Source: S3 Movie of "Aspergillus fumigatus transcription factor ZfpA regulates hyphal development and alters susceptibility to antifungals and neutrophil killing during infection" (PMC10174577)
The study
The authors compare wild-type A. fumigatus (CEA10 background) with strains in which zfpA is deleted or overexpressed. They use zebrafish larval infection, human neutrophil co-incubation and antifungal drug tests to ask what ZfpA does during infection.

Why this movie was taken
It is the overexpression (OE::zfpA) example from a set of co-incubation movies, one per strain. Spores were grown for 8 h at 37°C to the germling stage in 24-well plates, then freshly isolated primary human neutrophils from healthy donors were added (100 per spore) and imaging began immediately, at 37°C with 5% CO2. Two germlings are in the field. Left panel: brightfield, showing neutrophils and fungus. Right panel: RFP expressed in the fungal cytoplasm, shown in grey; the authors use its presence as the sign that a germling is alive. Neutrophils carry no fluorescent label. Widefield microscope, 20x objective; one frame every 3 min for 12 h, with the clock printed in minutes (0 to 720). Scale bar 20 µm.

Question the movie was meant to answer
How do neutrophils and OE::zfpA germlings interact over 12 h, and what happens to each germling's growth and RFP signal?

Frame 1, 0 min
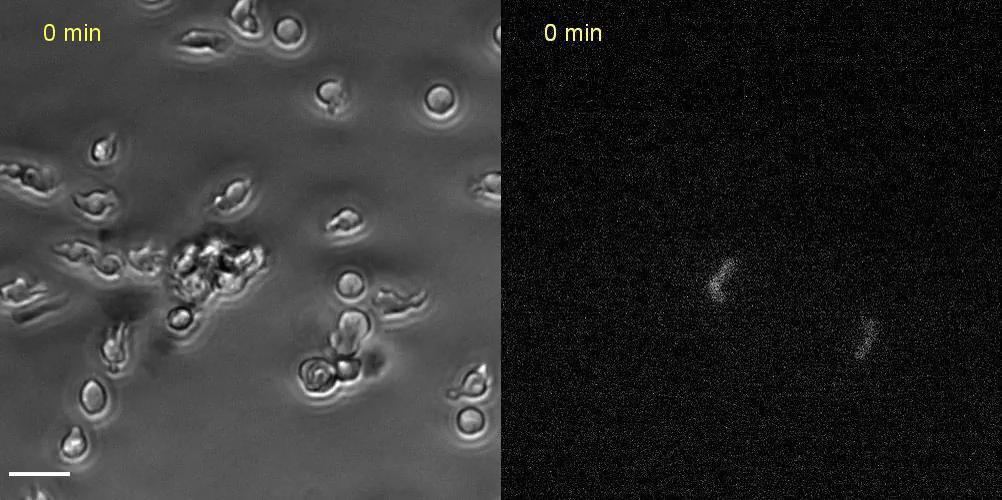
Two young *Aspergillus fumigatus* germlings are meeting human neutrophils, the phagocytes that normally keep this mould from forming invasive hyphae. A germling grows at its tip, where vesicles deliver membrane and enzymes that build a wall of glucan and chitin. Neutrophils sense wall components and opsonins, crawl in and engulf spores or spread over hyphae too long to swallow, then attack with NADPH oxidase products and granule proteins. In other work ZfpA overexpression gives hyperbranched, highly septate, chitin-rich hyphae [PMC11069582]; here it tests whether altered fungal physiology changes the outcome of that attack.

Both germlings still hold RFP in their cytoplasm, so by the authors' criterion both are alive. Each is a short, unbranched rod roughly 13–15 µm long, one slightly bent and brighter. The brighter one lies within a dense clump of several neutrophils, so contact and clustering had already begun by the first frame, probably in the minutes between adding cells and imaging. The dimmer one already overlaps an elongated cell in a smaller group of about three, once a fixed offset of roughly 7 µm between the panels is allowed for. Elsewhere, many neutrophils are elongated with ruffled or tapered ends, the polarised shape of crawling cells, while others remain round and probably have not yet spread. The dimmer RFP could mean lower expression or focus, so it does not by itself show damage.

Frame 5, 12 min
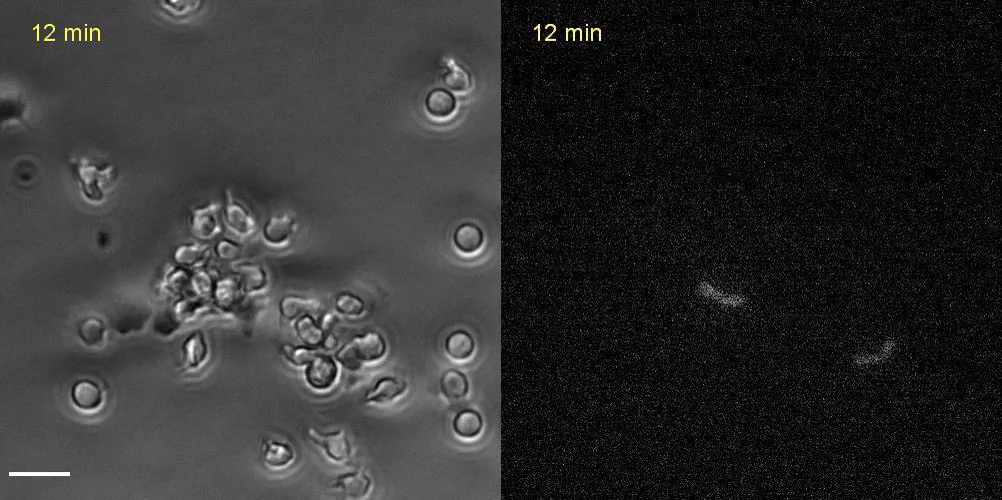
The neutrophils are now recruiting to both germlings. Crawling cells that were scattered at the start collect around the brighter germling, and by 9–12 min a second cluster has gathered at the dimmer one, which began with only about three neighbours. The surrounding field loses many of its polarised cells, while several round cells barely move, so this looks like directed crawling rather than drift. In other work, neutrophils that contact fungi release leukotriene B4 and chemokines that draw in more cells; such relay signalling is probable here but not visible.

The neutrophils also seem to be handling the germlings mechanically. The brighter one turns progressively through roughly 80°, and the dimmer one swings mostly between 3 and 6 min, as expected if attached cells tug on poorly anchored fungus. Both keep their RFP, so neither has been killed by the authors' criterion. Any lengthening is too small to separate from rotation or tilt, so growth cannot yet be judged.

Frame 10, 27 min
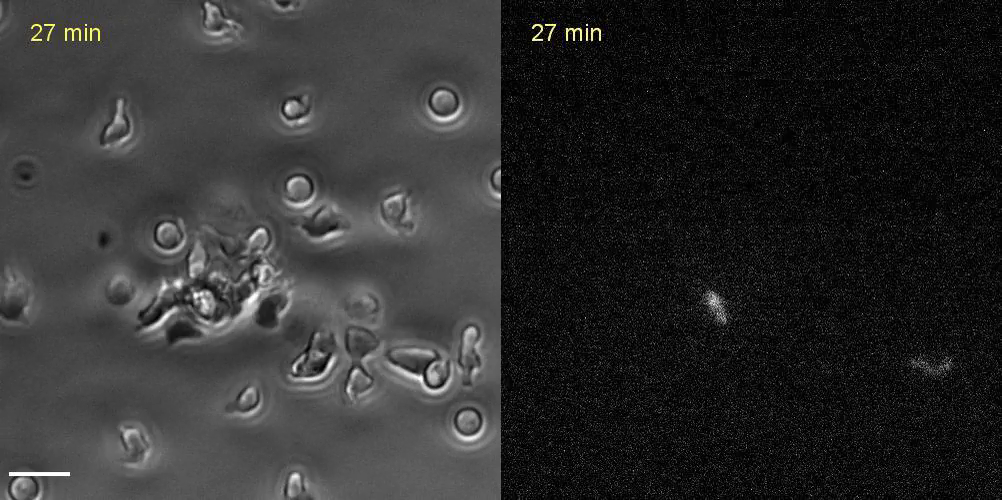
The neutrophils have moved from gathering to handling the fungus, and the swarm keeps reorganising. Around the brighter germling, they pack into a tight ball by about 18 min, then loosen into a granular core with spread cells at its edge. The germling turns another 40° or so within this core. Its RFP looks shorter and more intense, most simply because the rod has tilted toward the optical axis, rather than because it shrank or made more RFP.

A single neutrophil has probably swallowed most of the dimmer germling and is carrying it. Once the offset between the panels is allowed for, the RFP rod fits inside the outline of one stretched neutrophil at 18–27 min, with a round neighbour beside it, and the pair travels nearly 20 µm away from the cluster it lay in at 12 min. A cell stretched to about the germling's own length is what engulfing a stiff rod should look like, though brightfield cannot prove that its membrane has sealed. The cells left behind thin out. Both germlings retain RFP, with no clear growth.

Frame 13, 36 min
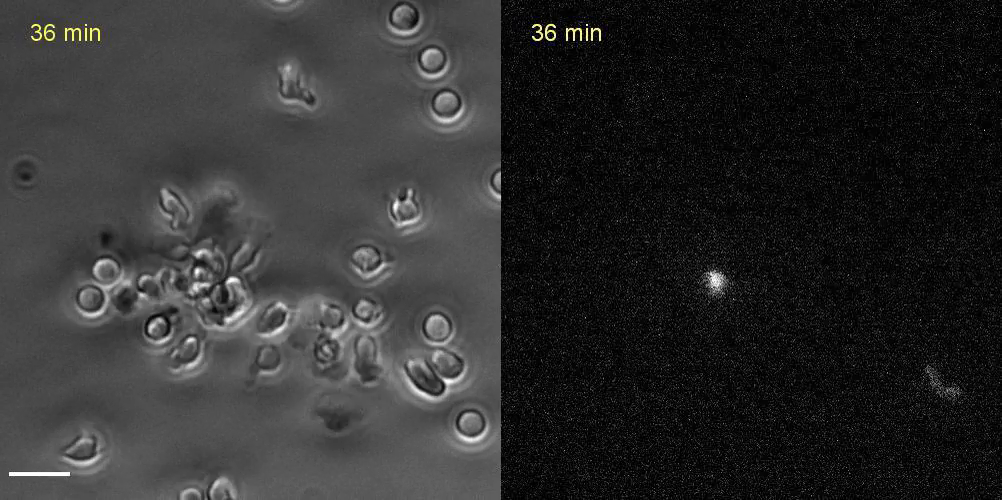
The neutrophils keep manipulating both germlings without killing either by the RFP criterion. In the main swarm, the brighter germling goes from a rod to a compact, intense spot at 33 min, then dims and spreads slightly by 36 min. This reversal supports the earlier reading: the surrounding cells are probably tipping it nearly on end, so its cytoplasm is seen along the rod's axis. Loss of cytoplasm should dim it rather than concentrate its signal.

The dimmer germling turns by roughly 40° and the elongated neutrophil that covers it turns with it, so the rod still fits within that cell's outline. Moving as one body strengthens the case that this single cell has engulfed most of it, although closure of the phagosome is still unproven.

Between the germlings, several neutrophils bunch tightly at 30 min, then separate into individual cells. No RFP-positive fungus lies there, so they may be responding to one another or to signals from the main swarm. Tilt still prevents any judgement of growth.

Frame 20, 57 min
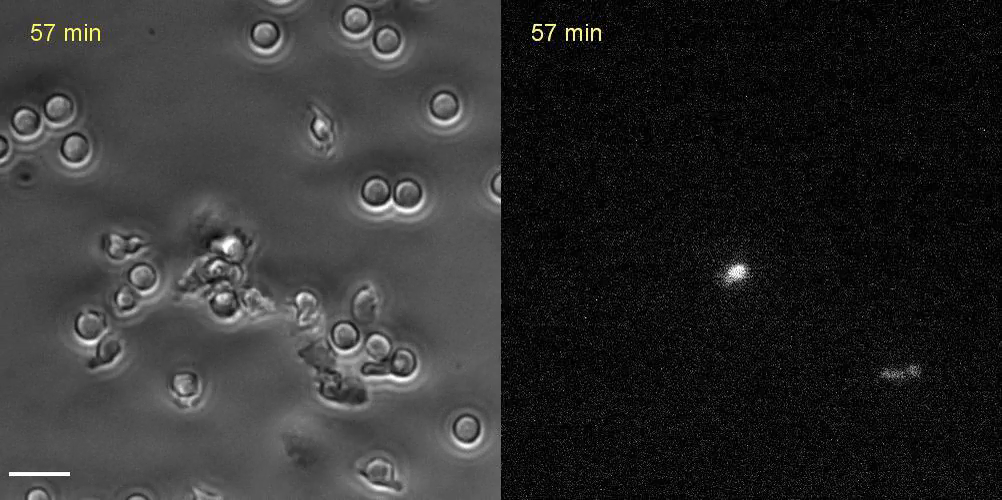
The neutrophils have held both germlings for nearly an hour without visibly killing either or letting it grow out. Around the brighter germling, the loose outer swarm thins to a ragged core of several cells, with a few crawling in or out. Its RFP alternates between a compact spot and a short oval, as expected if the cells keep tilting it, with no hypha emerging.

The dimmer germling moves about 14 µm toward the neighbouring cluster with its neutrophil. That cell, earlier stretched around the rod, is now a round body with a bare, short rod projecting from it, and RFP fills both the rod and the part inside the cell. The neutrophil has therefore probably failed to keep the whole germling enclosed, a common problem when a phagocyte takes on a target longer than itself.

In the neighbouring cluster, neutrophils gather again after 36 min around a granular cell that becomes a dark, ragged mass. This may be a dying neutrophil, since in other work such cells can seed swarms, but RFP-negative fungus is not excluded. Smooth round cells entering elsewhere probably drift passively.

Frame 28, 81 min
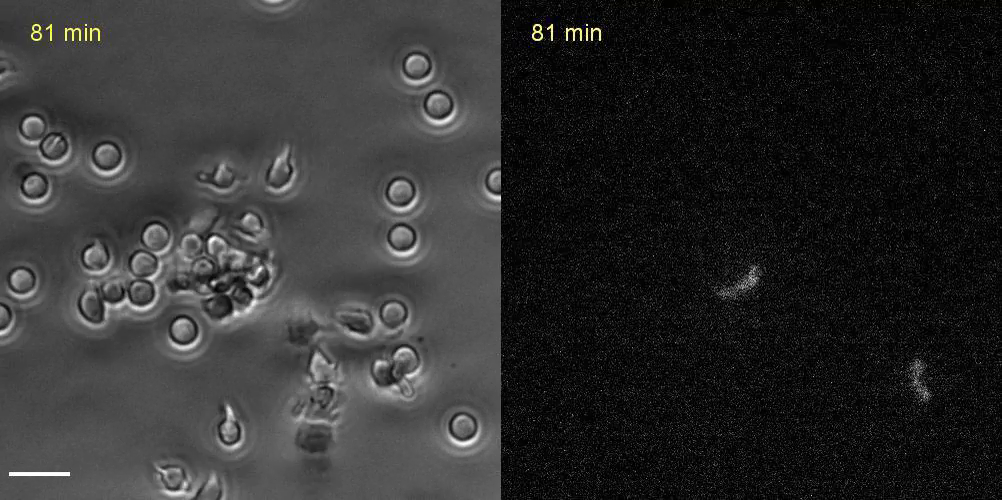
The neutrophils are renewing their attack on the brighter germling, and the swarm that had thinned by 57 min grows again. Crawling cells join from about 66 min and form a dense, multilayered cluster by 78–81 min, so recruitment comes in waves, probably sustained by signals from cells in contact with the fungus. Several round cells settle at its edge without obvious spreading.

Within the swarm, the germling opens from a compact spot into a bent rod by 72 min, as its bright end fades. This reversal supports tilting over shrinkage. The rod spans about the same length as in the first 20 min, so it has not grown measurably, and its total RFP falls back only to about the starting level. Its dimming therefore fits flattening better than loss of cytoplasm.

The dimmer germling swings sharply between 72 and 78 min, and the rod projecting from its neutrophil swings with it. RFP runs along this rod once the panels are aligned, so the rod is the germling's exposed end, still held by two cells. Both germlings retain RFP, so neither is dead by the authors' criterion.

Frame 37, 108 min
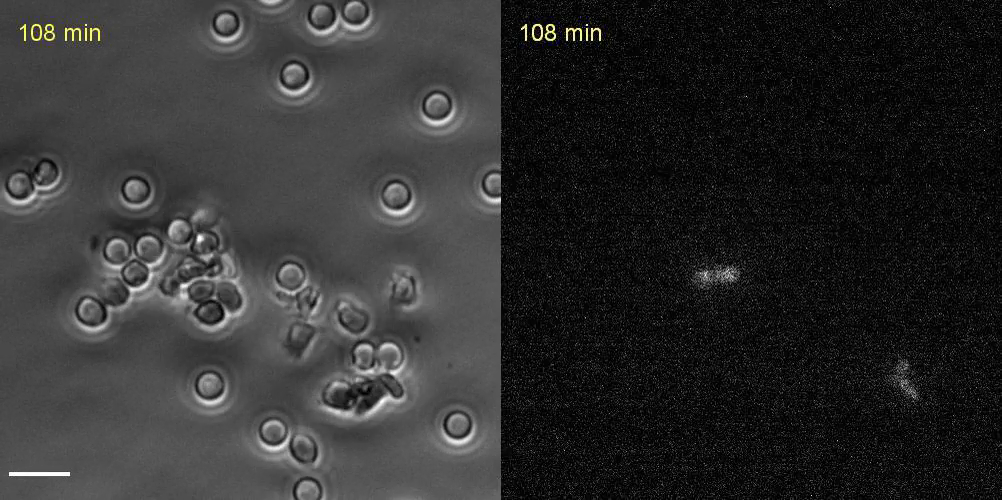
The neutrophils still restrain the first germling, while the second may be starting to grow. In the main swarm the first germling lies almost flat, so its length can be read: it stays about 15–16 µm while swinging toward horizontal and shifting a few micrometres. A free germling at 37°C would probably have lengthened measurably by now, so tip growth appears held back, though no neutrophil-free germling is here for comparison.

The second germling briefly becomes a compact, intense spot at 84–87 min, then returns to a rod of about 14 µm by 90 min; its cytoplasm was probably just tipped on end. Lying flat again, it holds about 60% more RFP than in the first 20 min, and its neutrophil-held end becomes hooked and, by 105–108 min, slightly forked. That fits continued protein synthesis and perhaps a new germ tube, though changes in tilt or focus could contribute.

Neutrophils from the neighbouring cluster close in and by 102–108 min reach this germling's exposed end. Such movement makes the ragged mass harder to explain as only a dying cell. The main swarm loosens again, but its core persists, and both germlings retain RFP.

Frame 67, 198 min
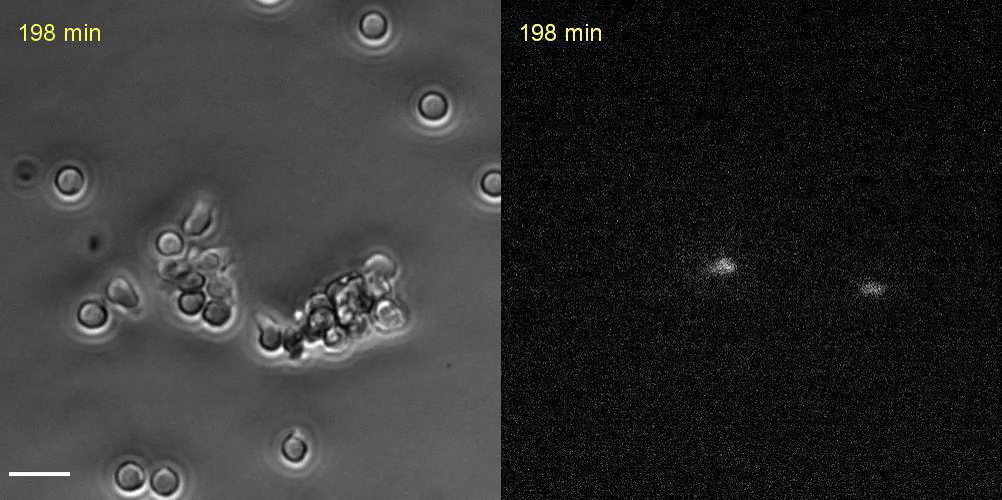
The neutrophils shift their main effort to the second germling, which has been growing and now begins to lose cytoplasm. From about 120 min it shows two or three RFP-positive arms, and by 168–174 min an L of roughly 20–25 µm. Its total RFP is nearly twice the starting level, so a second germ tube or branch has probably formed despite the neutrophils holding it. In other work, neutrophil contact makes *A. fumigatus* hyphae branch [PMC5261818].

A handful of attackers becomes a dense, multilayered swarm of roughly ten or more cells by 183 min, and between 171 and 183 min the swarm and the germling move together by about 25 µm, so the cells are probably hauling their target as they crawl. During that haul the L collapses to one compact spot by 177 min, then a dim, short oval by 186 min holding about half the earlier RFP, and the second arm does not return. Tilting alone raised the signal before, so part of the germling has probably been breached.

The first swarm sheds several outer cells but keeps its core. Its germling stays near its earlier length until 189 min, then looks shorter, with one bright end, at unchanged total RFP. Both germlings still retain RFP, and neither has escaped as a long hypha.

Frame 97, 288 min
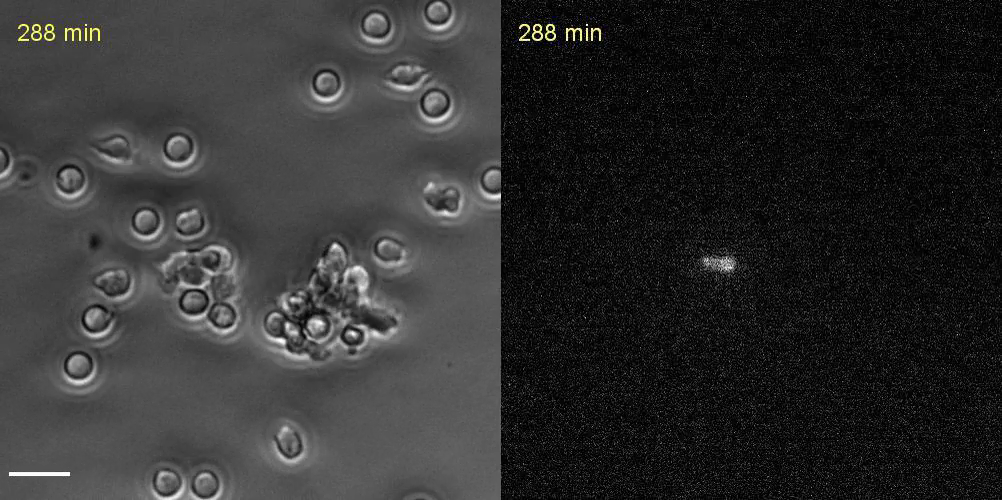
The neutrophils have probably killed the second germling. What was left of its RFP stays steady to about 210 min, then fades over some 12 min: it is a small, dim streak by 216–219 min, barely detectable at 222 min, and does not return through 288 min. Earlier tilting concentrated the signal into a brighter spot, whereas this loss follows fading. It therefore fits a breached membrane leaking cytoplasm, or RFP destroyed by oxidants and proteases, although defocus or screening by the thick swarm could contribute. With half the signal already gone by 186 min, the germling seems to have died in two steps, perhaps one arm or compartment at a time, but no septum is visible.

The swarm persists for at least an hour after the signal disappears. Its cells keep rearranging, and dark, ragged bodies appear along its edge, perhaps dying neutrophils or debris. The remaining fungal wall or neutrophil-derived signals probably hold the cells there; the wall need not vanish when the cytoplasm is lost.

The first germling survives by the authors' criterion among fewer neutrophils, with steady total RFP. It swings and partly swings back without growing out. The two outcomes thus diverge within one strain, perhaps because the second met a denser attack.

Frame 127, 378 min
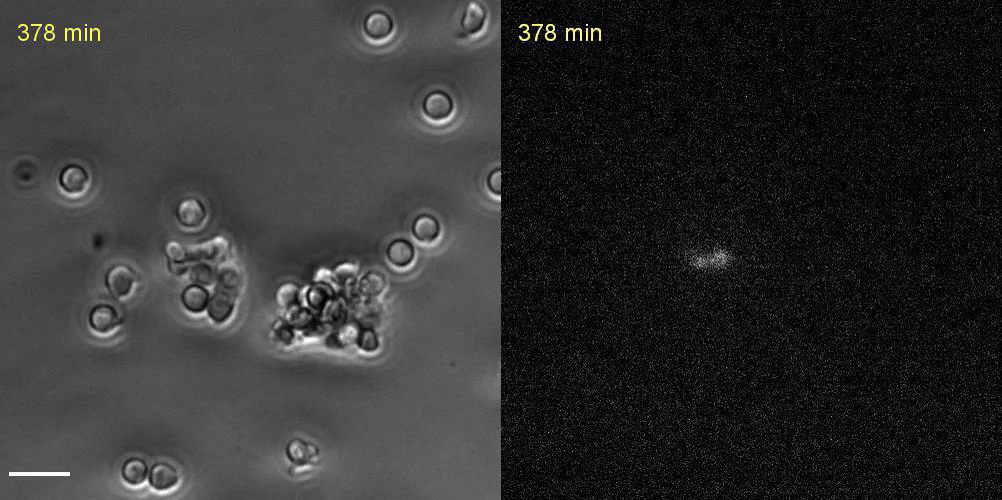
The neutrophils have settled into a standoff with the first germling, which remains alive by the RFP criterion but has not grown out. About half a dozen cells stay packed against it, changing little apart from local reshaping, while the germling rocks slightly. A knobbed, rod-like outline about 18–20 µm long is clear by 363–378 min, and RFP fills nearly all of it once the panels are aligned, so this is the germling itself, with one neutrophil curved around its blunter end. Its total RFP is essentially unchanged, so it is neither leaking nor making much new cytoplasm; its brightest part dims slightly, which flattening or bleaching could explain.

The second germling's RFP stays absent, which strengthens the case for death. Its swarm nevertheless persists, pulling in from a ragged spread into a compact mass of rounded cells by 318 min. The dark extension at its edge disappears by 303 min, so it was probably a spread neutrophil rather than debris. Few polarised cells still crawl nearby, suggesting that recruitment is waning while adhesion, residual wall or local signals keep the clusters together.

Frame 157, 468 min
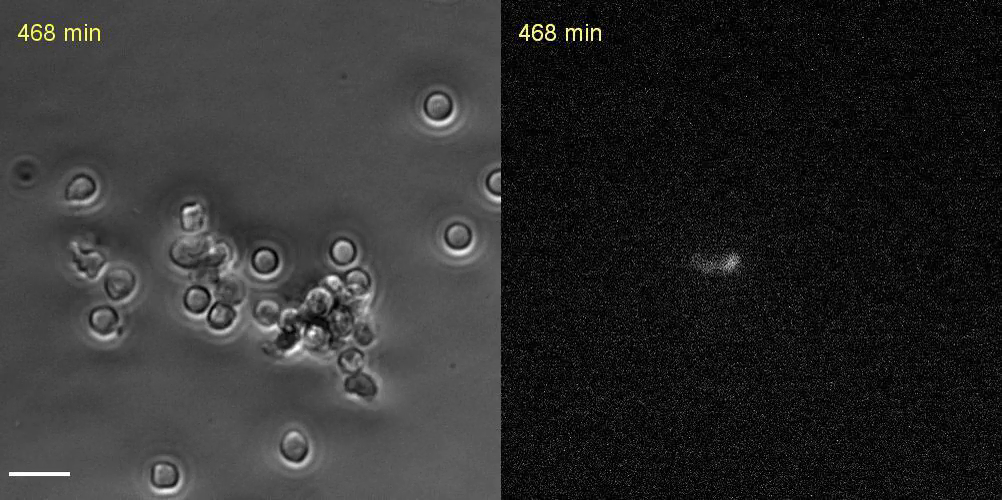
The neutrophils still contain the first germling without killing it by the RFP criterion, nearly 8 h after they were added. A small group stays attached while the germling rocks one way by 393 min, the other by 423–438 min, then back, steeply at 450 min. This suggests continued tugging by motile cells. Its total RFP hardly changes through these turns and ends concentrated toward one end, so its membrane is holding and nothing points to slow leakage. It spans about 16 µm, within its earlier range, so there is still no evidence of outgrowth. A cell whose size and RFP content both stay flat for hours looks growth-arrested rather than dying.

The second germling's RFP remains absent, and its swarm loosens: the spread lower margin breaks up, and elongated cells appear at or just beyond its edge at 408, 423 and 453 min. They may be leaving or visiting. My suggestion that recruitment was waning was too simple, because cells remain motile and exchange with the swarm may continue. The persistent core probably reflects adhesion to residual wall or to other neutrophils.

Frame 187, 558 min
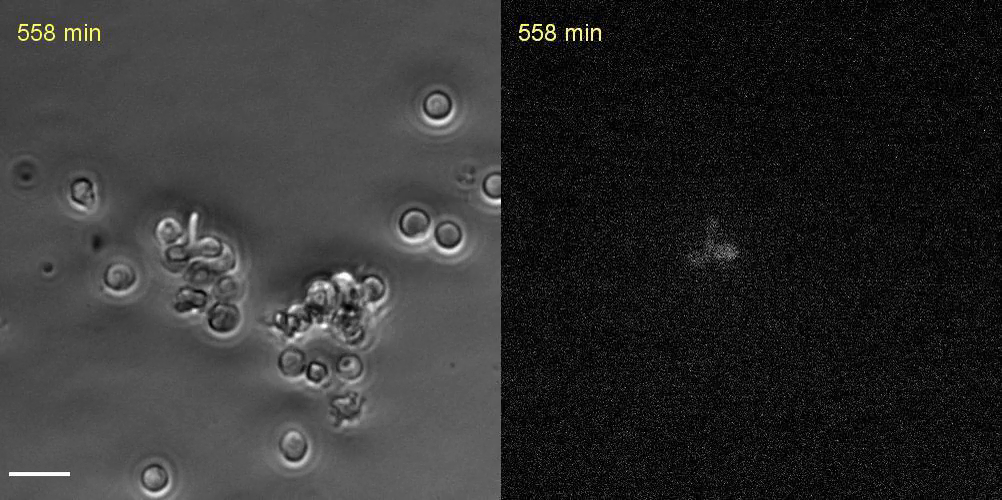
The first germling is now growing out of its neutrophil cluster. A stub about 5 µm long appears on the side of the rod at 531–534 min, beside a ragged neutrophil that touches its tip at 540–549 min and then rounds up. It lengthens to about 10 µm by 558 min, roughly 0.2 µm/min, as a smooth, slender rod; RFP shows in it from about 543 min and lies along it once the panels are aligned. This fits a new branch or germ tube with cytoplasm spreading into it, although its sudden appearance at 5 µm suggests that it began out of focus or under a neutrophil. The containment I described was therefore probably a delay: the fungus kept enough polarity and wall-building capacity to resume growth. In other work, neutrophils stall *A. fumigatus* tips and the hyphae answer by making new ones [PMC5261818]. Aging neutrophils may also be losing killing power.

The second germling's RFP stays absent. Its swarm continues to loosen, as rounded cells separate from the lower edge and a ragged, spiky cell sits beyond them by 558 min. Crawling cells still visit, but they do not visibly reinforce the attack on the emerging arm.

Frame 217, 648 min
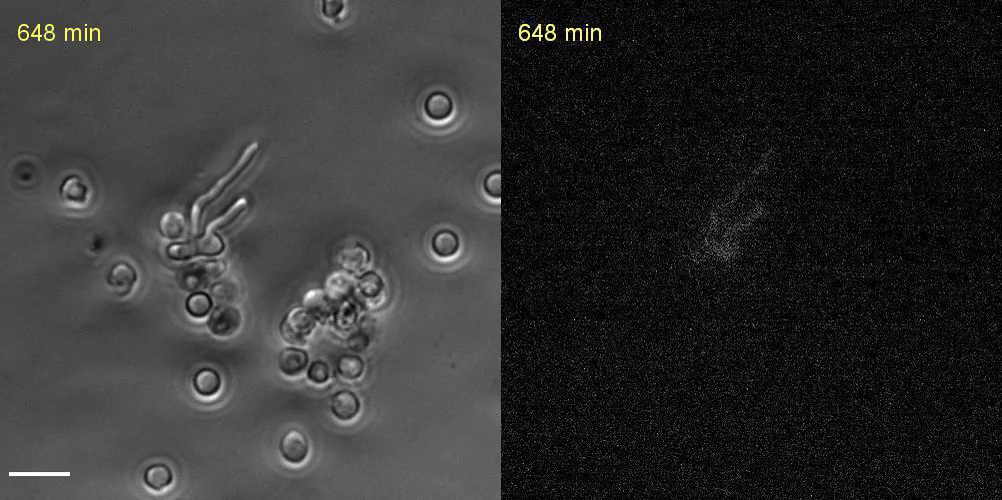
The first germling has escaped: both arms now grow as hyphae, since mere tilting could not supply this much new length. The first arm extends from about 10 to 40 µm at a fairly steady 0.3 µm/min. A second buds from the blunt end of the same knobbed body at 600–603 min and reaches about 15 µm. Until 597 min a neutrophil is spread around that end; by 600 min it has collapsed away, the end bulges, and the new tip appears there. Release of the neutrophil's grip may have freed this site, though the timing is the only evidence. Steady elongation implies sustained vesicle delivery and wall synthesis at each tip, so the long attack did not permanently disable the polarity machinery.

RFP extends along both arms, so the cell remains alive. Its brightest part dims, but total RFP rises by roughly a third, so the cytoplasm is spreading through a larger cell that makes more protein, rather than leaking.

The attached neutrophils stay behind as mostly rounded cells and do not follow the tips, suggesting they are exhausted or dying. The second germling shows neither RFP nor hyphae; its swarm still rearranges until about 636 min, then hardly moves.

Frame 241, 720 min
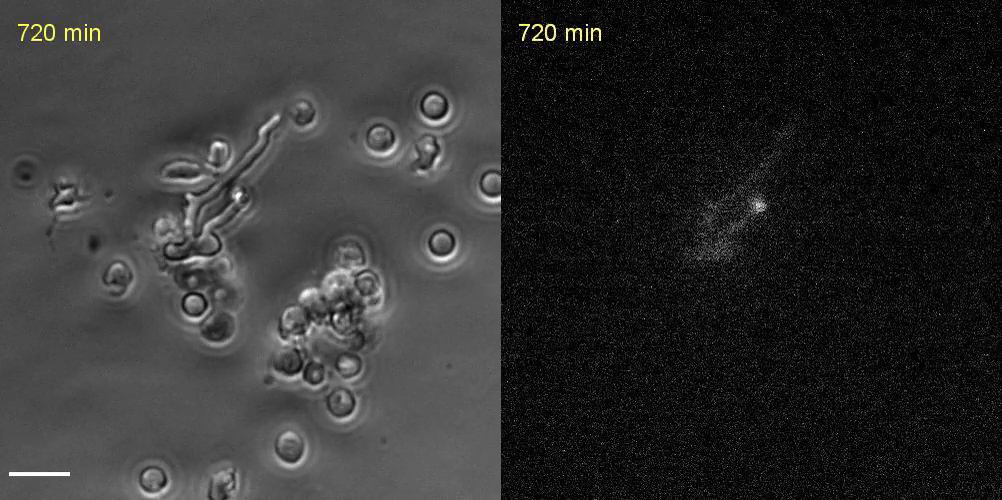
Newly arriving neutrophils probe the escaped hyphae but do not stop the fungus. From 660 min polarised cells crawl in, touch or lie along the first arm by 666–684 min, then round up or move on, without rebuilding a swarm. The neutrophil left at the germling body turns granular and ragged from 681 min, probably dying, and the second germling's swarm is almost motionless.

The first arm's tip slows to roughly 0.1 µm/min during this contact, then regains nearly 0.3 µm/min with a kink, reaching about 50 µm. The neutrophils may have briefly disturbed its polarity machinery, though the timing is only suggestive. From 705 min the arm's base and bend become beaded; these could be neutrophil fragments on the wall or new buds.

The second arm stalls after about 660 min at roughly 15 µm. Its tip was already bright in brightfield before the new neutrophils came, so they did not start the change. RFP then concentrates there in a rounded body, probably a swelling or cytoplasm extruded after local wall failure but still enclosed. RFP persists in both arms and its total rises by a further two thirds or so, so the first germling ends alive and growing, while the second shows neither RFP nor outgrowth.

